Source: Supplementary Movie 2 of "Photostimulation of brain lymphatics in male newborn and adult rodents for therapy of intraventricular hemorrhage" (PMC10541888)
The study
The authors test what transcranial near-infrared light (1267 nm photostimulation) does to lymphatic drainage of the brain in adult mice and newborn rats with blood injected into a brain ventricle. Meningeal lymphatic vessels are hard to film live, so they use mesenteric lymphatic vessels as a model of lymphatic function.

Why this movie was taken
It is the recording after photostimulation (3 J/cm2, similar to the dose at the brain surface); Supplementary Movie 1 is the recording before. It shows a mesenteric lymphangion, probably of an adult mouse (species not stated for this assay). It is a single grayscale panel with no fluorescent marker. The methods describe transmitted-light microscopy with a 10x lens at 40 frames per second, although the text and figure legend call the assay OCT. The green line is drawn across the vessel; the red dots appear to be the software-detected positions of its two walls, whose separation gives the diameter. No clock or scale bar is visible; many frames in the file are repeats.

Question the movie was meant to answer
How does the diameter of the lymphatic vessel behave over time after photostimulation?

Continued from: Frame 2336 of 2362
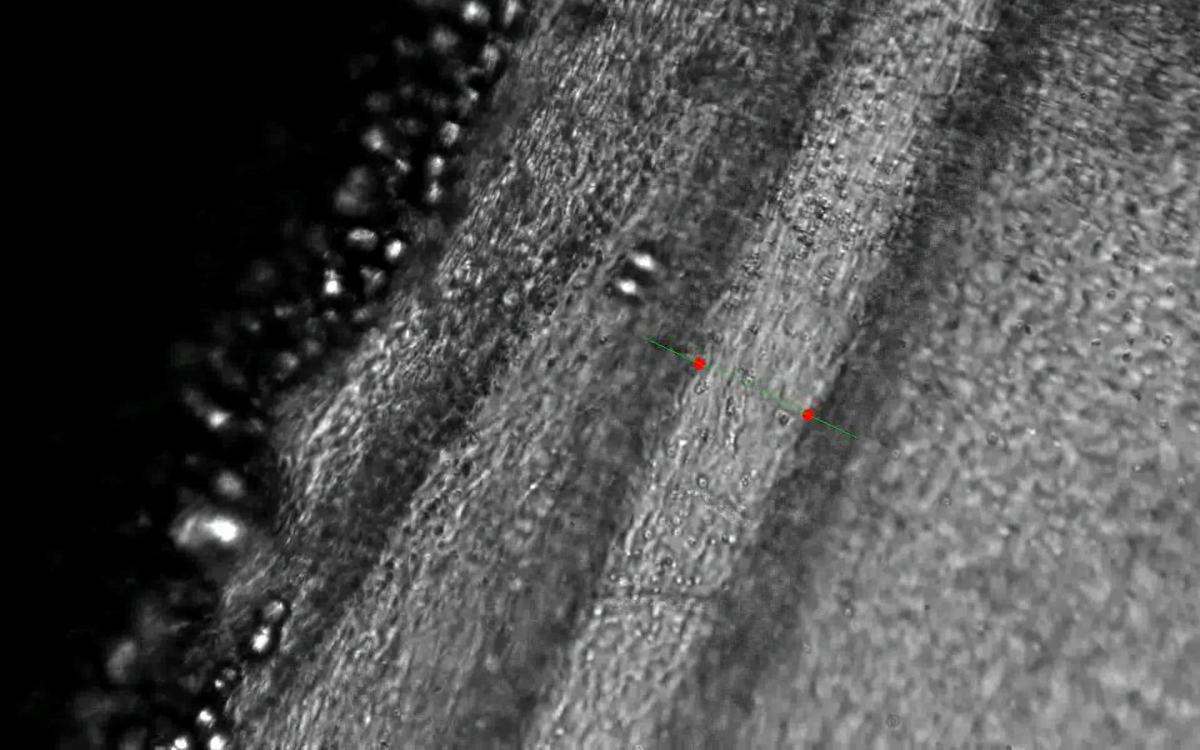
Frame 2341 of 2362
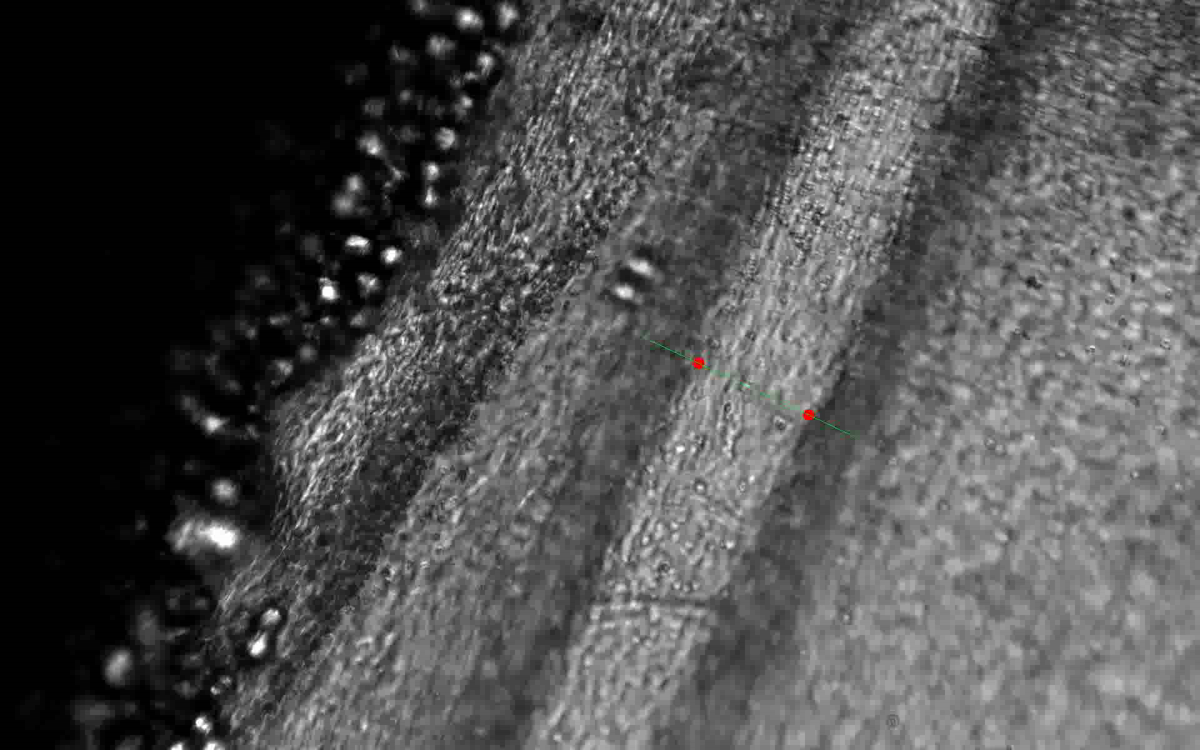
The lymphangion's muscle stays largely relaxed, and the vessel remains incompletely refilled at about a tenth below its usual resting width. Wall separation grows by only about 1%, within tracking jitter, so neither the last part of filling nor a fifth contraction is visible. So short an interval cannot show whether muscle tone or slow inflow is holding the lumen back.

The fat cells, the mesentery and the few lumen cells that can be matched beside the line all shift together slightly, mostly along the vessel's axis. This is probably the tissue being carried by gut or breathing movement, and those cells following it fits attachment to the endothelium or nearly still lymph rather than streaming.

The transverse line across the lumen darkens and sharpens without a matching wall movement. A closing or shifting leaflet could do this, but fine texture elsewhere blurs at the same moment, so a focus or compression change is at least as likely.

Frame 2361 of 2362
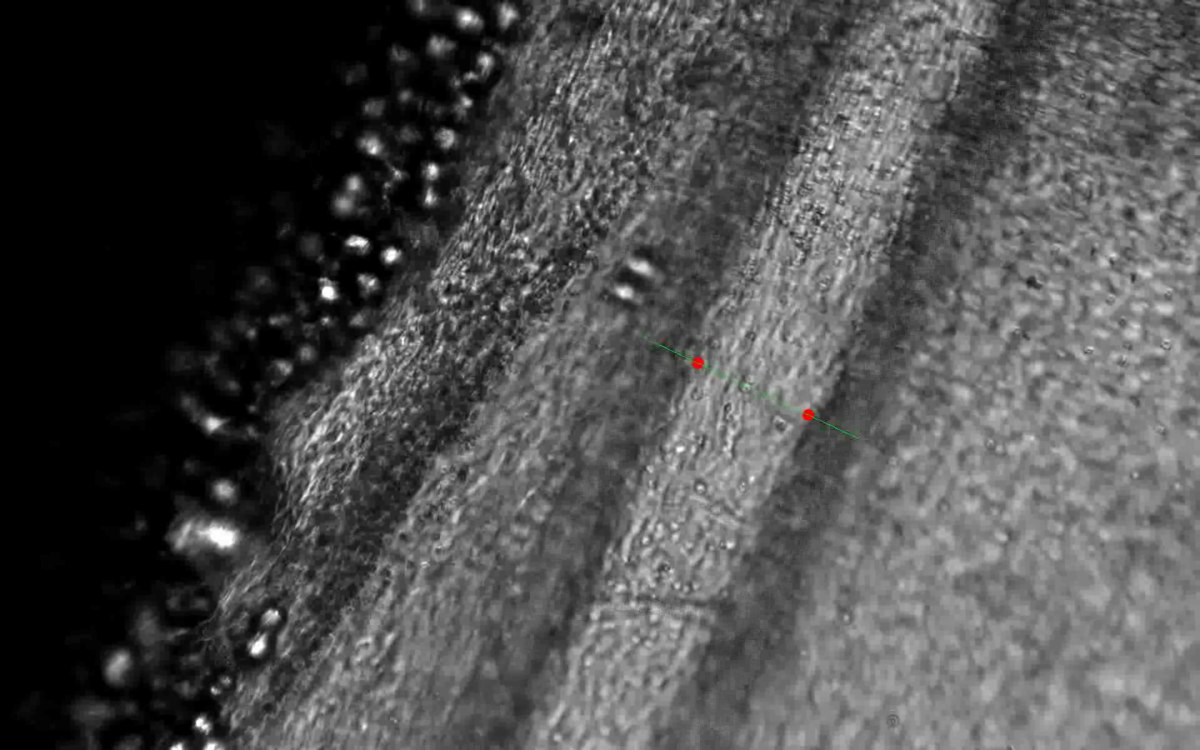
The lymphangion ends the record in late diastole, its muscle largely relaxed and its lumen still about a tenth below the usual resting width at the markers. Both wall positions are practically unchanged, so no fifth contraction occurs. Attached lumen cells near the measuring line also keep their places. The interval is too short to show whether residual tone or slow inflow limits filling.

The transverse line softens slightly without any wall movement, which fits a small focus or compression change at least as well as a valve leaflet moving.

Over the whole movie after photostimulation, this vessel contracted strongly four times, by about a quarter of its width in the first three beats and by about a third in the fourth. It refilled smoothly after each of the first three, to a resting width that slipped by a few percent over the record; the fourth recovery is cut off. Between beats, free cells mostly travelled toward and past the valve-like lines, with brief reversals, so the pumping accompanies net lymph transport. The muscle and its pacemaking clearly work, but one recording cannot show that the light strengthened or quickened them.

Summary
A mesenteric lymphangion pumps lymph by contracting the muscle around its endothelial tube, with one-way valves setting direction. In lymphatics generally, pacemaking and calcium entry trigger each beat; neither is visible here.

The vessel first rested near full width (frames 1–236). Its first contraction began around frame 236–241, reached nearly a quarter below rest by 286, was relaxing by 476 and had recovered by 611. The second began around 777, deepened by 921, was refilling by 1021 and had recovered by 1316. The third began around 1370 and was refilling by 1691. The fourth began around 1980 and reached about a third below rest near 2090, deeper at every level examined along the vessel. The record ends with incomplete refilling (2271–2361).

For a round segment of fixed length, the strokes would expel about 40% to just over half of its local volume. Between beats, free cells in the lumen mostly stream toward and past two valve-like lines, with short reversals early in the record and near peak contraction. These are file-frame times; no freeze longer than a few file frames was found, but conversion to seconds is not possible.

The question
After photostimulation, diameter cycles repeatedly between a resting width and strong narrowing. Frames 1, 286, 611, 921, 1316, 2016 and 2091 show this best. Four contractions begin roughly 540, 590 and 610 file frames apart, fairly regular and perhaps slowly lengthening. The first three narrow the vessel by about a quarter, the fourth by about a third. Resting width slips by about 4% at the wall markers and 5–12% by the visible wall edges; slow tissue drift may contribute. Each refilling is smooth: the apparent pauses and steps come from the software switching between two edges of one wall.

The recording before photostimulation (Supplementary Movie 1), of what appears to be the same site, covers about 1,100 file frames, longer than any interval between beats here. It shows only one shallow narrowing of about 5% and otherwise nearly steady walls, although free cells still stream, mostly in the same direction. The pair therefore fits stronger phasic pumping after the light. It cannot prove cause: focus differs, the true time bases are unknown, and there is one vessel and no sham-treated control.

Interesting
Lymph flows even while the walls are still, and in the recording before the light too. The free cells travel mostly toward the two lines during late filling and rest (frames 131–236, 581–760, 1691–1960), but run backward at frames 1–75 and briefly near peak contraction (about 1515 and 2100). Open valves and pressure from neighbouring segments could explain this. Confidence is high for the direction between beats, low for the cause; flow during the fast strokes could not be followed. Injected tracer beads filmed at full frame rate, with pressures recorded at both ends, would test it.

The curved and transverse lines fluctuate about twice as much as nearby lumen texture even when the walls are still, and a similar curved line comes and goes in the recording before the light. This favours valve leaflets over wall folds; confidence is moderate. Their slower fading with each contraction also involves focus. Labelling valve endothelium and imaging in depth would settle this.

The fourth beat is the deepest, by all three levels measured, and the vessel narrows most in the part away from the lines. Stronger muscle recruitment or a lower load could explain the deeper stroke; confidence is high for its depth, low for the cause. Calcium imaging of the muscle with luminal pressure recorded would separate them.

